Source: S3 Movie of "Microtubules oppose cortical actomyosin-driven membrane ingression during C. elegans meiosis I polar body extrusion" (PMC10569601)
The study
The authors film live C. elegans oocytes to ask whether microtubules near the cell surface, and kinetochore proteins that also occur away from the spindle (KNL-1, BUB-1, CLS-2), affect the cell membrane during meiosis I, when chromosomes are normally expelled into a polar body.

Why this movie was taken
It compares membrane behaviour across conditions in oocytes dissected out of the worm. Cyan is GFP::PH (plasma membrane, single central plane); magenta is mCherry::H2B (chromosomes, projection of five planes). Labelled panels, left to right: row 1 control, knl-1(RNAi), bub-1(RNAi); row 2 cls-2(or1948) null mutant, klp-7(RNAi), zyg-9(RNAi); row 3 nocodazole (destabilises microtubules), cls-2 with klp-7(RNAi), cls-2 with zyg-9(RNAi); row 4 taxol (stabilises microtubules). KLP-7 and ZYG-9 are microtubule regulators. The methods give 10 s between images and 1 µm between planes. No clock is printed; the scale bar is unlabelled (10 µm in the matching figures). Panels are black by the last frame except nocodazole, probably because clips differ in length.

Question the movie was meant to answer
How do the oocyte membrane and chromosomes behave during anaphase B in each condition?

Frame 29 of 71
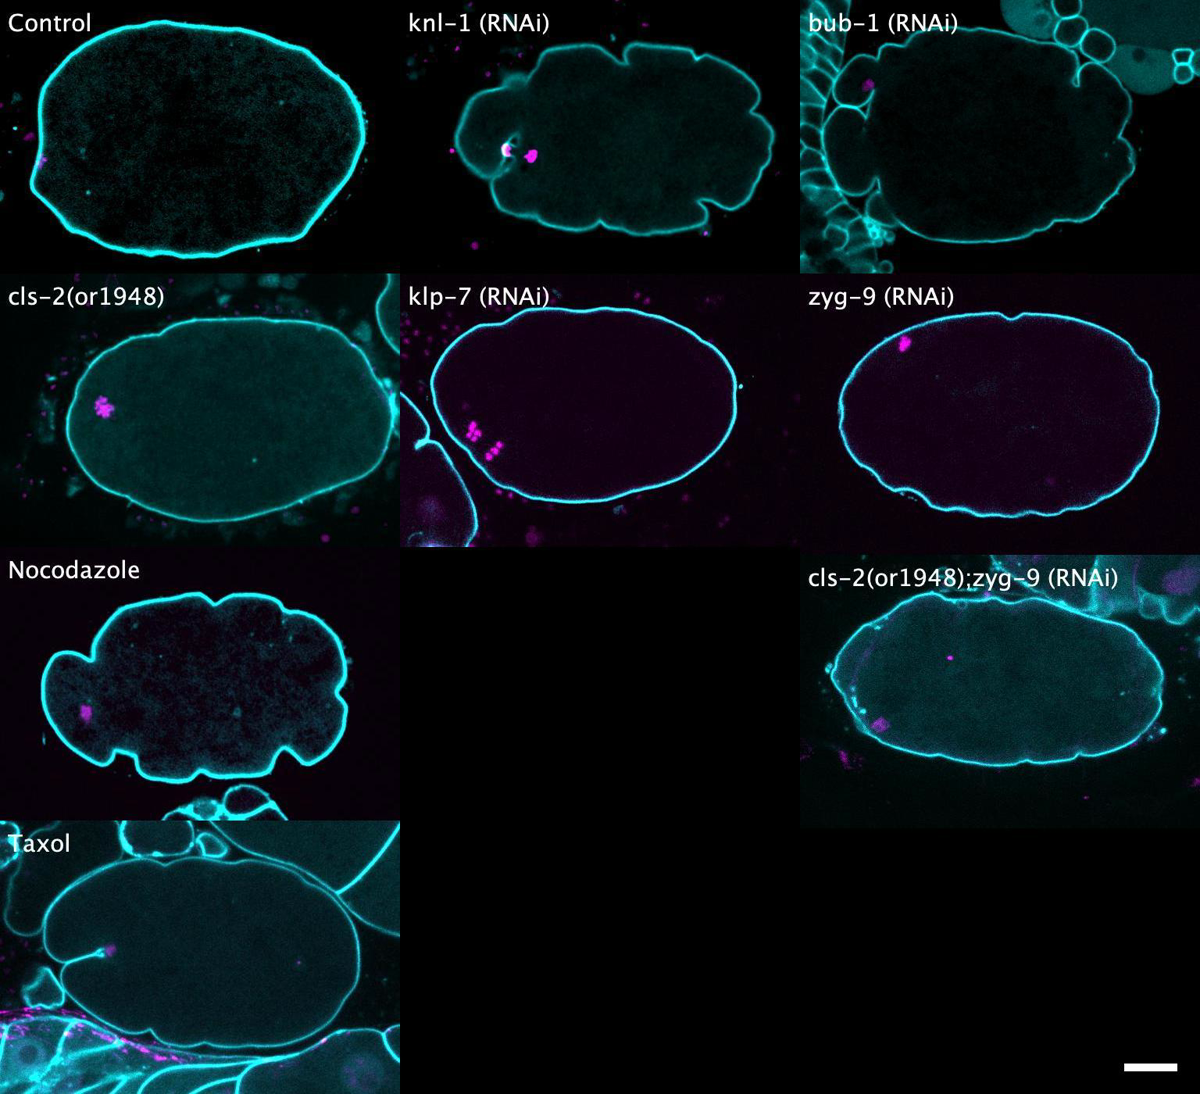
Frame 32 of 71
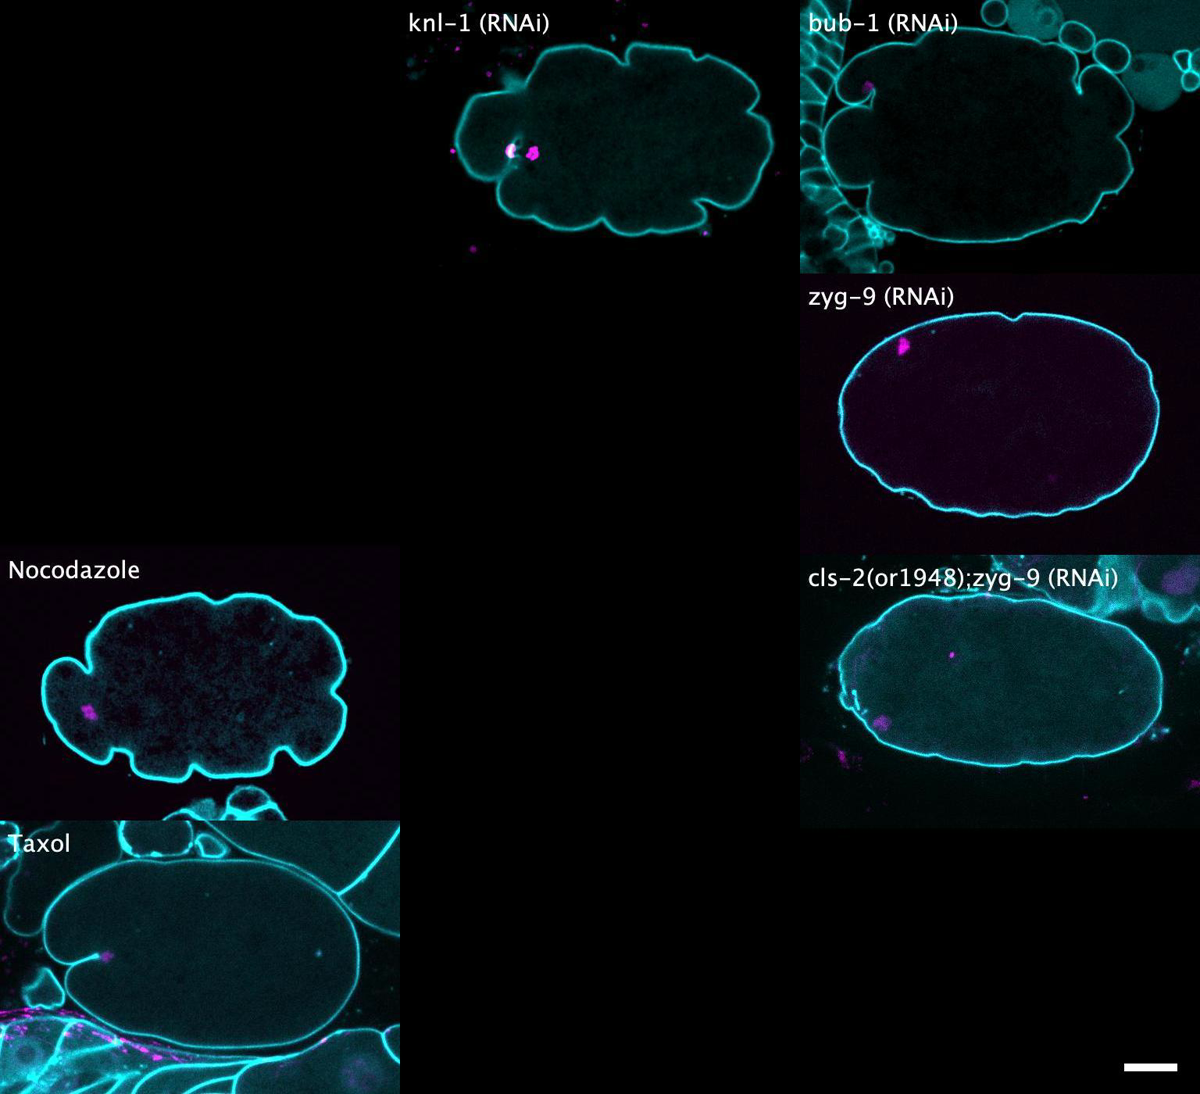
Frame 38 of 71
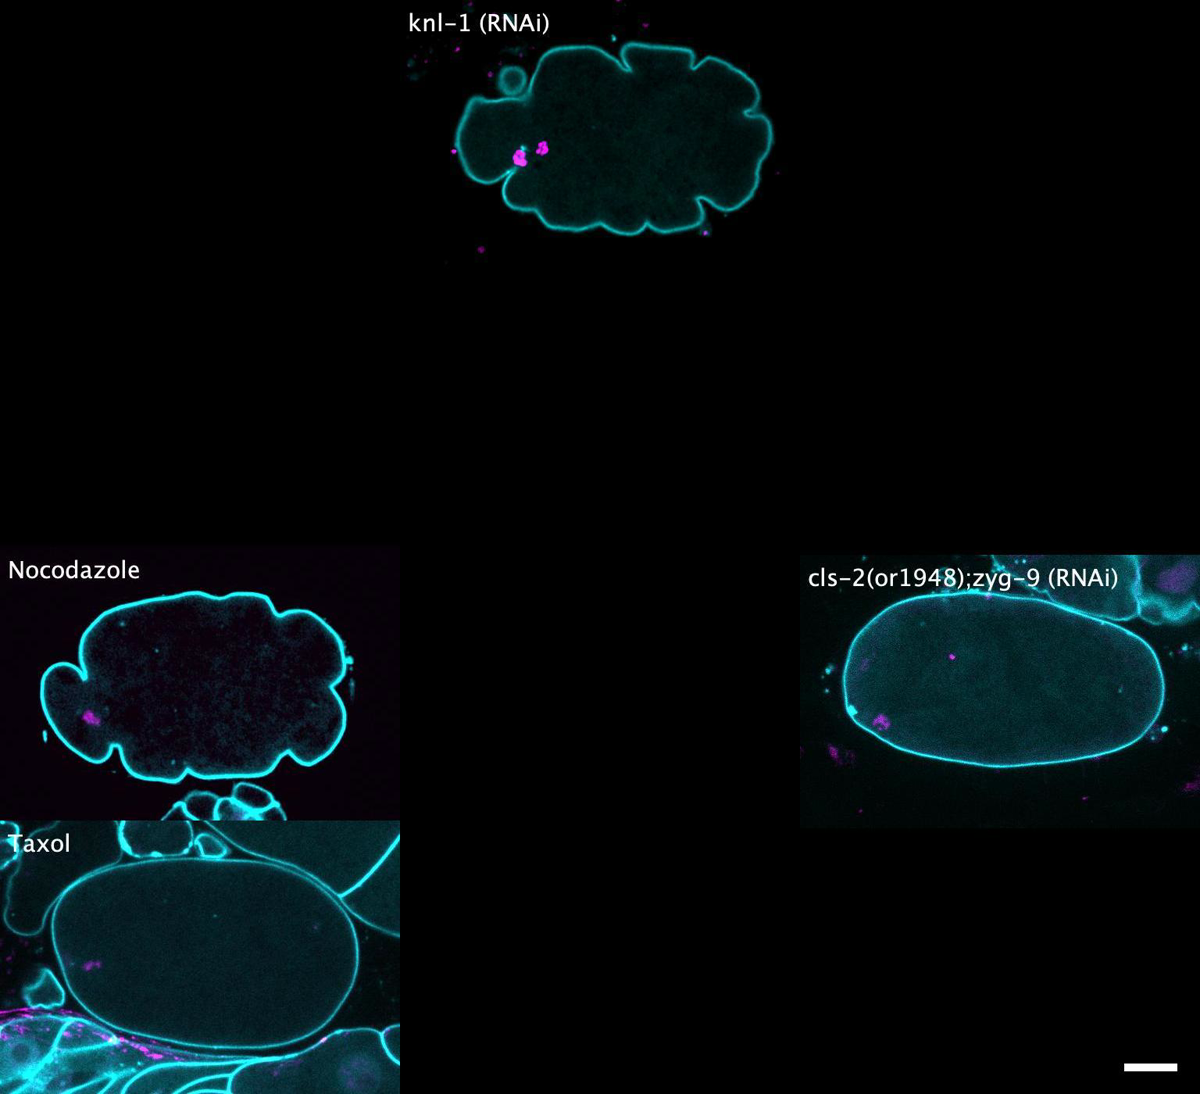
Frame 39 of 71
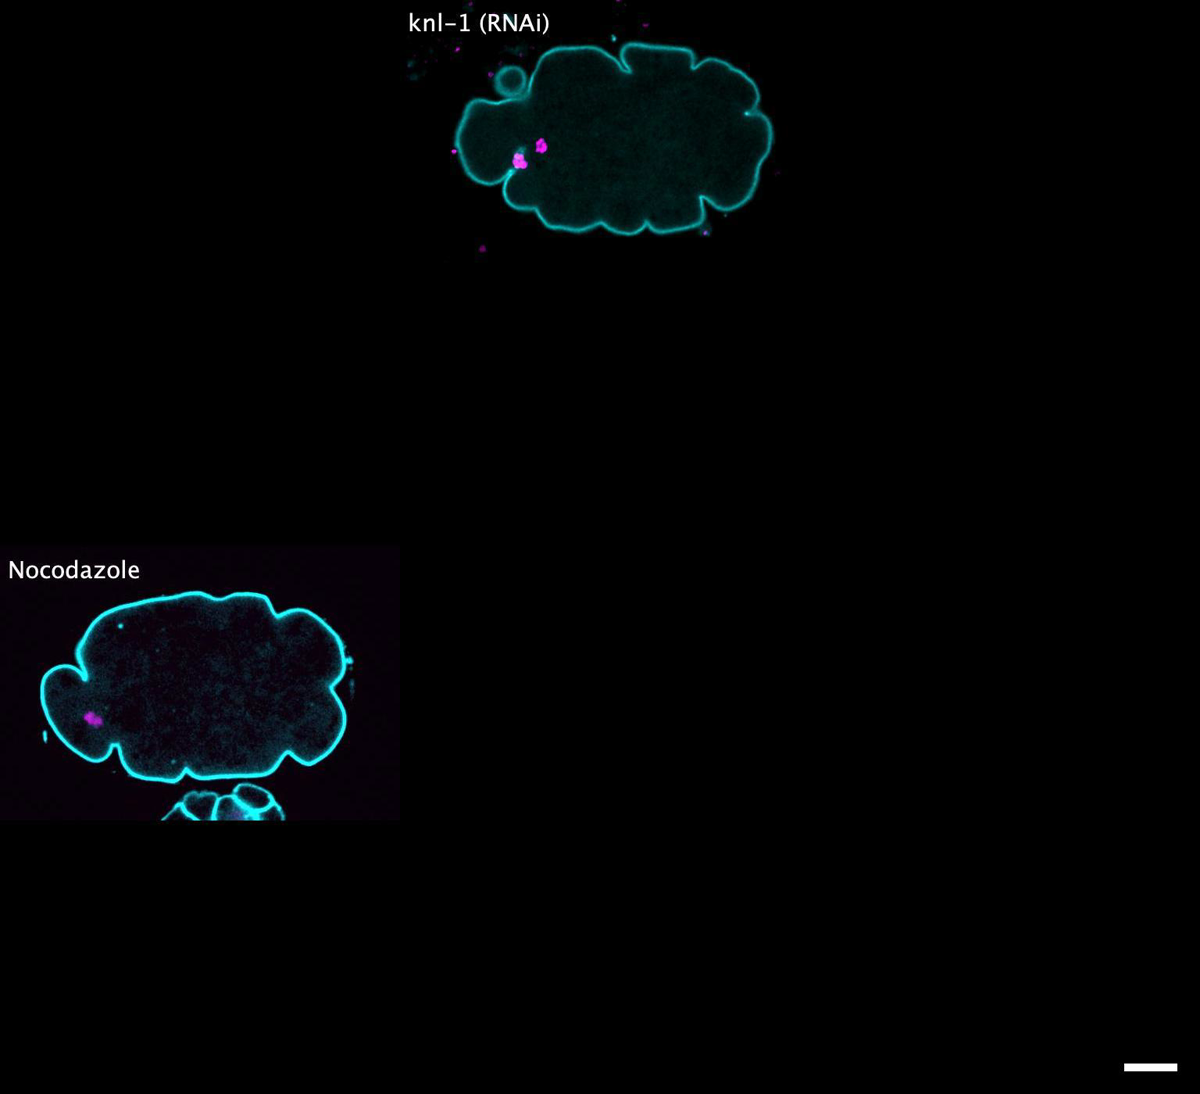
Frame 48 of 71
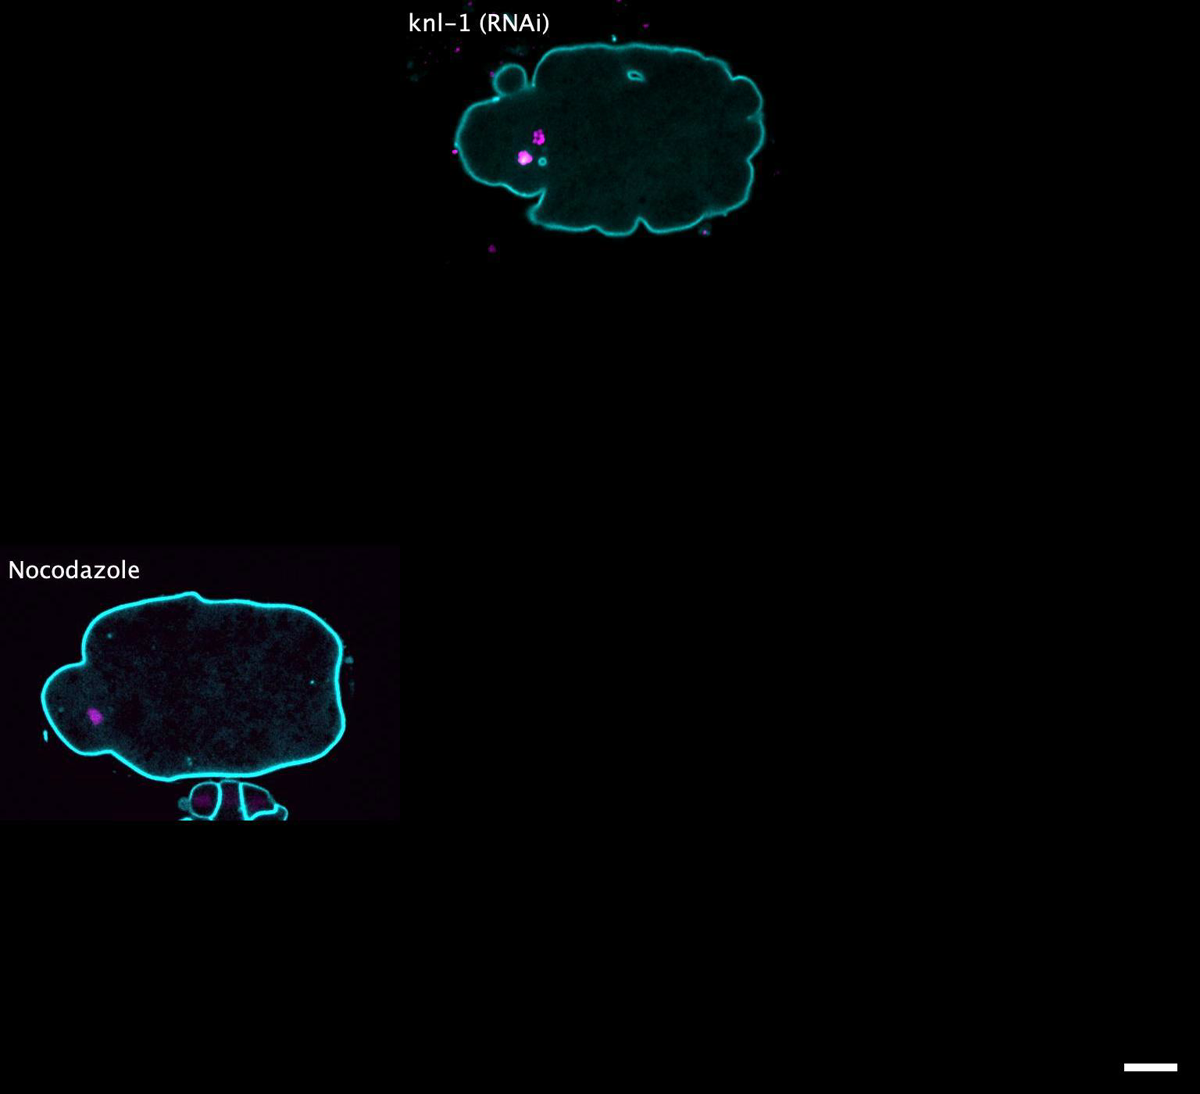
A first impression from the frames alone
The outer chromosome set keeps membrane signal and stays compact inside the oocyte while its sister set loosens. Seen: membrane signal overlaps the outer set around frames 27-35, weakens, and is strong again around frames 45-48. The set then moves close to the inner set without merging. The inner set loosens while the outer remains compact. Inference: partial or complete membrane wrapping might separate the two sets, giving one cytoplasm two chromatin states, like a polar body internalised by furrow collapse. Adhering furrow remnants or overlap between the single membrane plane and projected histone planes are alternatives.

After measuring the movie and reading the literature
Swallowed chromosome set stays compact beside loosening sister
In one worm egg depleted of KNL-1, the chromosomes that should have been expelled were drawn back inside with a patch of cell membrane on them and stayed tightly packed while the sister set beside them came apart, but whether the membrane causes this is untested.

The central limit comes first: this is one oocyte, filmed in a single membrane plane, so closure of membrane around the chromosomes cannot be tested, and the one comparison available partly counts against a membrane cause.

In this knl-1(RNAi) oocyte the surface began to fold around the outer chromosome set. From frame 22 a membrane crescent lies on its outward face, furrows flank it, and by frame 29 a cytoplasmic lobe has folded over the cleft. The cleft then regresses, leaving both sets inside. Green signal over the outer set peaks at 148 above cytoplasm at frame 31, drops to 42 at frame 38 and returns to 105 at frame 44, while the inner set stays at 4-13. The return coincides with a retracting furrow tip that touches the set at frames 39-42 and leaves a patch on it.

The second half of the finding also holds. The inner set opens gaps, its core variation rising from 0.12 at frame 41 to 0.66 at frame 65; the outer set stays at 0.04-0.15. The outer set is partly saturated, but its darkest core pixels at frames 53-65 are 119-172, against 0-61 for the inner set. Radius of gyration and peak counts do not separate the two sets, so the claim rests on gaps and core texture. They approach to about 19 pixels without merging.

The inner set's loosening is ordinary: the same field uses visible separation of retained chromosomes to mark meiosis II. The outer set's compaction needs explaining. Isolation, as in a swallowed polar body, is one candidate. No closed ring is resolved, although vesicle rings beside it are, and the strong patch has gone by about frame 51, when the chromatin difference is largest. A faint excess of green remains over its core to the end, which could be membrane above or below the plane. In klp-7(RNAi), two retained sets with no membrane left on them also differ, about 7 frames out of step on the same measure, so intrinsic asynchrony remains a serious rival; the knl-1 lag is at least 18 frames.

The text read does not describe the event. Fig 4D appears to show this oocyte with only one chromosome mass at 510 and 680 s, which leaves the outer set's depth uncertain. Figs 8 and 10 and S5 and S7 Figs were not opened. Release of chromosomes by regressing furrows is already reported (3 of 11 mei-1(RNAi) oocytes). What is left as new is the membrane carried in and the compact set, in one oocyte. The Methods give 16 focal planes per time point, so the original stack could test closure.

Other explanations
(1) Membrane fragments or vesicles stuck to a set lying free in the cytoplasm, about 0.3. For: moving, patchy signal; vesicles beside the set; second patch delivered by a furrow tip. Against: does not by itself explain compaction.
(2) Intrinsic asynchrony between two retained sets, about 0.3. For: the klp-7 sets are out of step by about 7 frames on core CV. Against: in knl-1 the lag is at least 18 frames. The klp-7 clip is too short, and one of its sets is bar-shaped, which raises its CV.
(3) Display or projection effect, about 0.15. Outer set partly saturated; its projected area rose from about 118 to 198 px over frames 31-37, as if it turned face-on or moved into the planes; part of the inner set's H2B loss could be chromosomes leaving the planes; Fig 4D omits the outer set, so its depth is uncertain. Against: gaps appear in one set only in the same projection.
(4) Chance overlap with an unrelated membrane fold: unlikely for frames 22-50, because the patch stays with the set after the furrow leaves.
(5) Bleed-through or bleaching: unlikely; the equally bright inner set at frames 26-35 shows little green, and the outer H2B does not fall.

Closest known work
PMC7571700 (opened, passages read), a study of CLS-2 and polar body extrusion. Same: in 3 of 11 mei-1(RNAi) oocytes two furrows pinched together, then regressed and released chromosomes back into the cytoplasm; meiosis II onset is defined by retained chromosomes visibly separating. Left as new: membrane carried in on the retained set, and one set staying compact while its sister loosens, in one knl-1(RNAi) oocyte; not mentioned in the passages read.
PMC10569601 (source, opened): furrow collapse and regression with failed extrusion in klp-7, zyg-9 and cls-2.
PMC10156168 and PMC11042349 (not opened; search-result openings only): polar body extrusion in BUB-1/PLK-1 and Ran-GEF studies; fate of a retained set not checked.

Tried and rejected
Correction: my first version said both klp-7 sets loosened within 2-3 frames, with CV 0.25 to 0.6. The numbers show one set rising from frame 21 (CV 0.35) to 0.62 at 27, and the other at 0.21-0.35, 0.26 at the end; this counts against the membrane cause.
Bleed-through, bleaching and chance overlap were checked with the inner set as control. The control oocyte's external polar body is dim and was lost at frame 29; its CV was below that of its sister at 5 of 8 sampled frames, so it gives no clear reference. Taxol and bub-1 panels could not be followed as two masses. Radius of gyration and peak count did not separate the knl-1 sets. Some comparison crops missed the chromosomes and were redone. The first knl-1 texture run failed when frames were skipped and was redone frame by frame. S4, S7, S8 lack this membrane marker. Searches returned no paper whose title or opening describes this.

